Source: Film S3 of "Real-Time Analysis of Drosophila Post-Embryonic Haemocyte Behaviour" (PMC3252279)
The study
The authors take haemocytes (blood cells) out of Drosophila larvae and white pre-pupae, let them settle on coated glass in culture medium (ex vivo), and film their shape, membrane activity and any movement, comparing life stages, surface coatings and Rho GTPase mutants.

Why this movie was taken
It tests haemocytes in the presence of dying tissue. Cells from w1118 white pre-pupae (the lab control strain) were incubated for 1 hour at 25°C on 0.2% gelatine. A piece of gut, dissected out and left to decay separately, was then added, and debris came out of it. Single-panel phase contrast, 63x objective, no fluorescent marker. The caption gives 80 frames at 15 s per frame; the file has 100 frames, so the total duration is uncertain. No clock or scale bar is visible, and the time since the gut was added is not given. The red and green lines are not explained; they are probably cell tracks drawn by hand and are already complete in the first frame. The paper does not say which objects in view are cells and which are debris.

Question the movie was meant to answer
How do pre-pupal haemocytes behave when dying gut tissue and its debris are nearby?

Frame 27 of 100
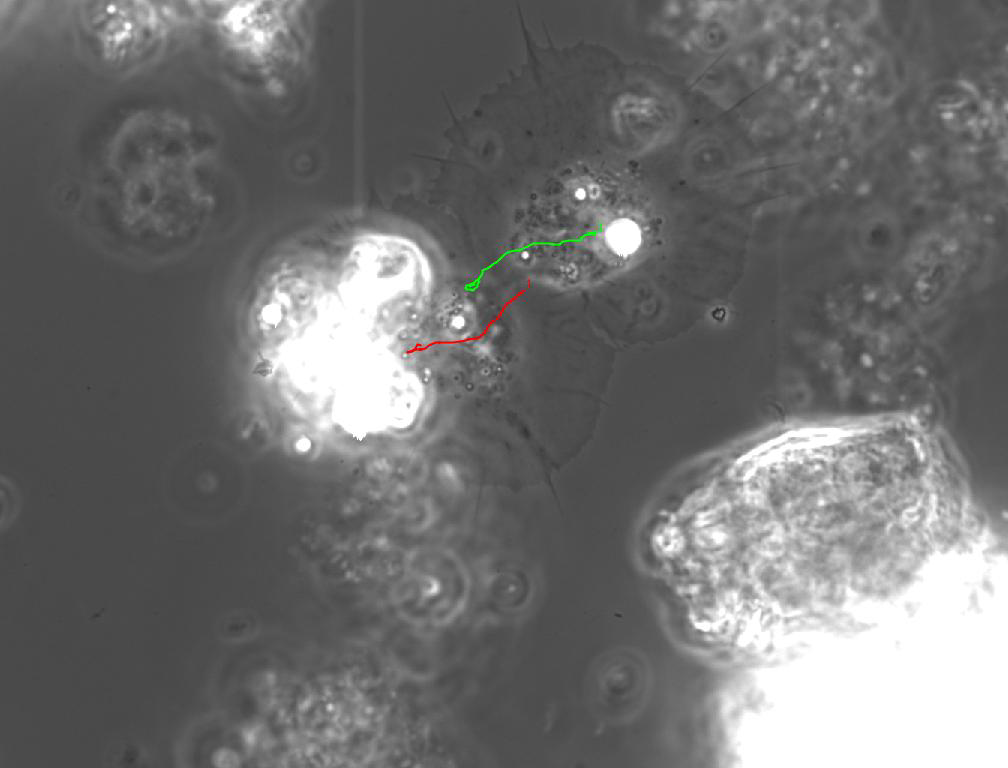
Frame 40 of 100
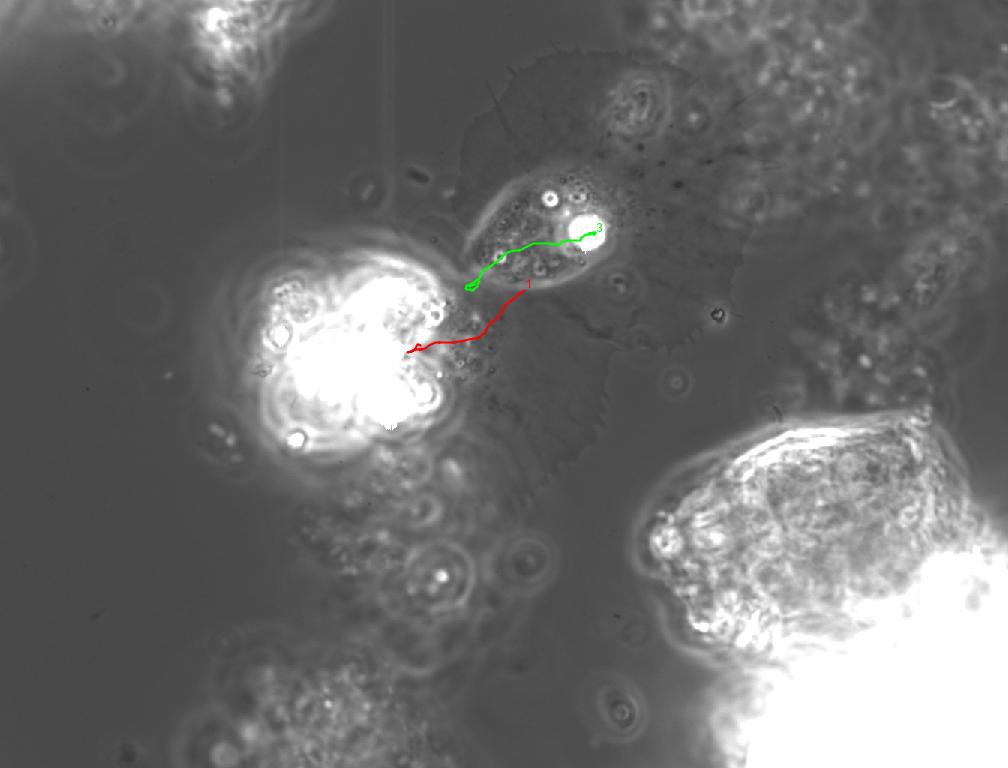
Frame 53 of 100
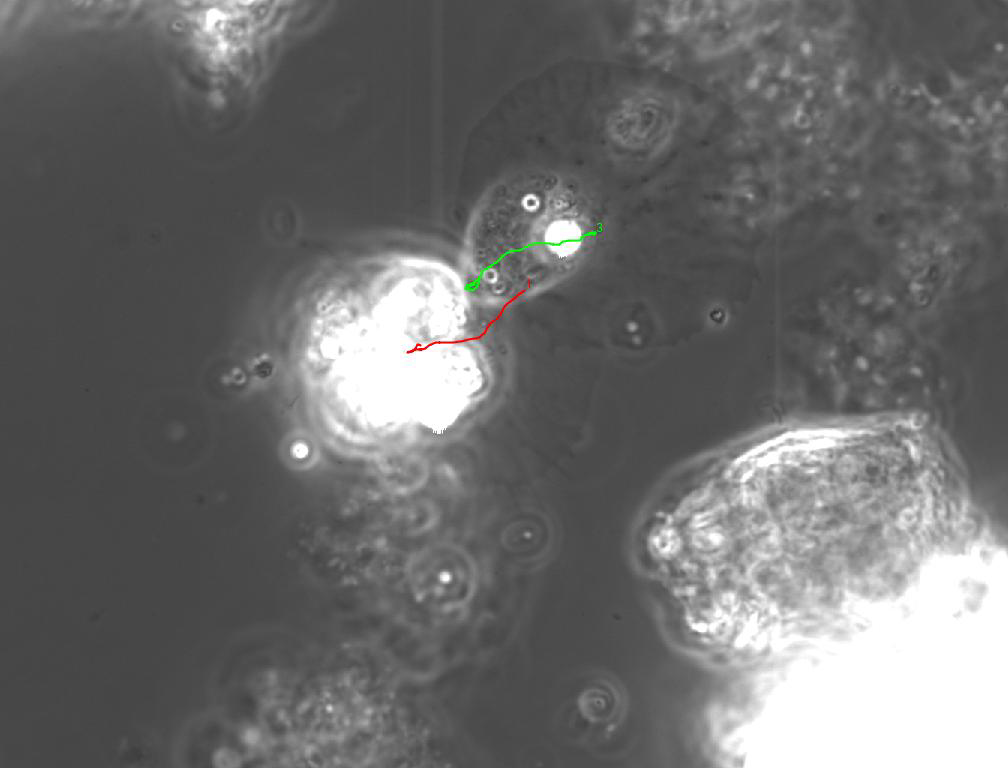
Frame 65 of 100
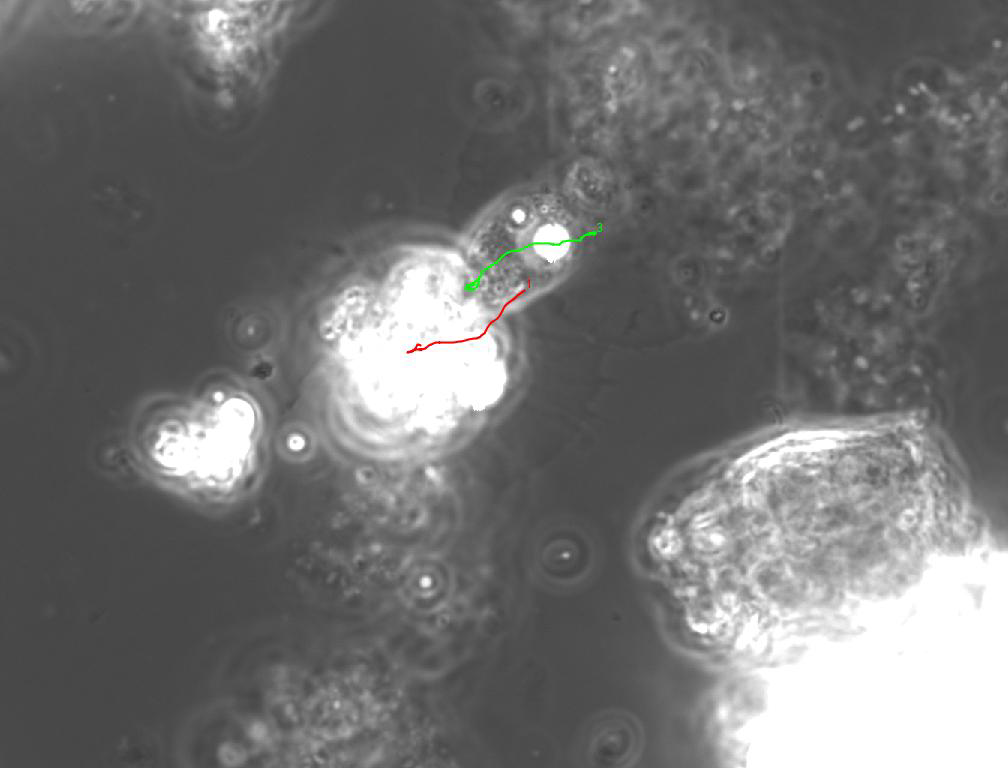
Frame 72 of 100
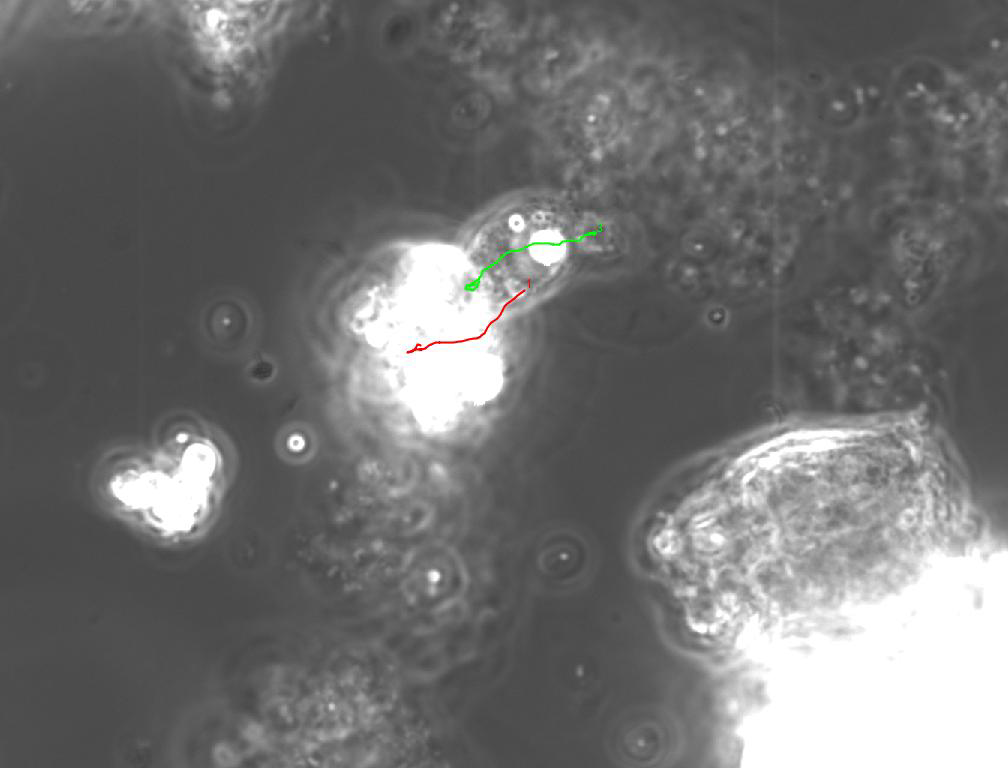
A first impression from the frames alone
Two cells appear to haul in a target larger than either cell body. Seen: after the lower cell arrives, the cluster travels toward the pair by a sizeable part of its own width. The speck and sphere stay on the glass and the gut does not move. Established: macrophages contract on bound targets, and fly haemocytes can encapsulate objects too large to engulf. Inference: this may be gathering of an oversized target, a step between chemotaxis and engulfment or encapsulation. The background mentions only behaviour near dying tissue, not target transport. Autonomous motion of a live cluster remains possible.

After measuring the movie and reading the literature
Blood cells may haul in oversized debris
In one film, one lump of material bigger than a fly blood-cell body slides toward the two blood cells touching it, by a quarter to a half of its own width in the reported interval, while nearby loose debris does not go with it; the cells may be pulling it, but the film has no test of force.

The film cannot show who supplies the force: there is no cut, no traction measurement and no inhibitor, and this is one cluster with two cells in one movie. What it does show is that the debris travels to the cells as well as the cells to the debris.

The lobed cluster, about 155 px wide, moves right toward two spread haemocytes. Between frames 28 and 65 the shift is 38-75 px depending on method: edges give about 70-75, a lobe 61, and silhouette matching only 38-55. That is a quarter to a half of its width. Motion goes on to frame 100 (80-135 px in all). Gut, fixed speck and right-hand debris move no more than 2 px in the fastest phase. The small sphere has no net drift but jitters.

The first reader's timing needs correction. The lobe creeps early (0.55 px/frame), stalls at frames 25-38 although the lower cell is already in contact, and is fastest at frames 38-56 (3.55 px/frame). That phase coincides with the upper cell meeting the cluster and the lower body disappearing beneath it. The upper cell's inclusion moves 80 px the opposite way.

Evidence against hauling is real. One clump without visible contact travels about 108 px, meeting the first reader's refutation in size. It goes left and down while settling, and is nearly still from frame 80 while the cluster moves 1.2 px/frame. Lower and bottom debris also shift right 8-13 px in some windows, and bob. In the fastest phase, however, 0 of 4 loose objects move right, which argues against general flow; a local flow remains possible.

Best reading, about 55%: the attached cells pull or carry a loosely held clump toward themselves. The nearest rival, about 22%, is that the lower cell crawls under it and shifts it. Flow is about 12% and a moving live cluster about 9%. Adhesion, contraction, each cell's share and whether the cluster is dead are untested. No wrapping or uptake is seen, so a step toward encapsulation is unsupported.

The paper reports the cell half of the event, approach and binding on contact. I found no mention of the target moving, and Figures 1-4 do not show this assay. S1 and S2 lack such a target.

Fly macrophages already draw debris in with filopods (PMC7262594). What is left as new is one candidate case with a target larger than the cell body. Marked inert clumps, myosin inhibition and cutting the contact would decide it.

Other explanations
1. Lower cell crawls under a loose clump and its rearward surface flow or bulk shifts the clump back; about 22%, overlapping mechanically with the best reading. For: body vanishes beneath, clump ends over its former spread area. Against: motion goes on to f100; 'rearward flow' itself is not measured.
2. Medium flow, settling or drift: about 12%. For: heart-shaped clump travels 108 px without contact; lower and bottom debris move right 8-13 px in some windows and bob. Against: 0 of 4 loose objects move right in the fast phase; gut and speck within 2 px; sphere jitter uncorrelated with the cluster (r 0.07, 0.09). A local flow around the cluster is not excluded.
3. A living cluster (fat body or haemocyte aggregate) moving or contracting itself: about 9%. For: lobe shape changes; creep in f1-13 before clear body contact. Against: no protrusions visible; fastest with contact. Saturation hides its interior.
4. Focus, saturation or swelling artefact: about 2%. Both edges and a lobe move together at three thresholds.

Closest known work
NEAREST OPENED: PMC7262594 (passages): Drosophila embryonic macrophages extend filopods to draw debris into the cell, sometimes while stationary, and envelop corpses nearly as large as the cell body. Same: fly macrophages pull debris inward. Left as new: one candidate case, in pre-pupal cells ex vivo, where the target is larger than the cell body and is displaced without being engulfed.
PMC12393715 (passages): pupal hemocytes carry and drive muscle fragments. Differs: fragments are inside single hemocytes, in vivo.
PMC3791455 (passages): macrophages push a lamellipodium under bound bacteria; cites filopodia pulling targets (Kress 2007, not opened). Differs: bacterium-sized; no inward pulling of attached bacteria was seen.
PMC6113741: fat body cells sweep debris aside while hemocytes engulf it. Differs: different mover.
PMC4878183 (passages): macrophages digest much larger dead adipocytes externally. Differs: no hauling in passages read.
PMC3863427 (passages): same lead author, ecdysone and motility; no debris hauling in passages read.
Search openings only: PMC5299216 (bead carried rearward on a fibroblast lamellipodium), PMC8585483 (macrophages squeeze targets).

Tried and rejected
First trackers for the speck, sphere and upper-cell inclusion had wrong coordinates and were redone. The lower-cell vacuole tracker locked onto the overlay lines after about f28, so only its early leftward motion counts. The speck tracker fails after about f76 (low scores), so the speck is used only before that. Threshold-150 centroids merge with debris from f61. The lower-debris tracker in a check drifted upward late; a check repeated it with chained and direct matching, which agree within about 5 px and show real bobbing. Upper-right debris matching is poor for f56-76 (0.36-0.52). Movies S1 and S2 gave no comparable target.

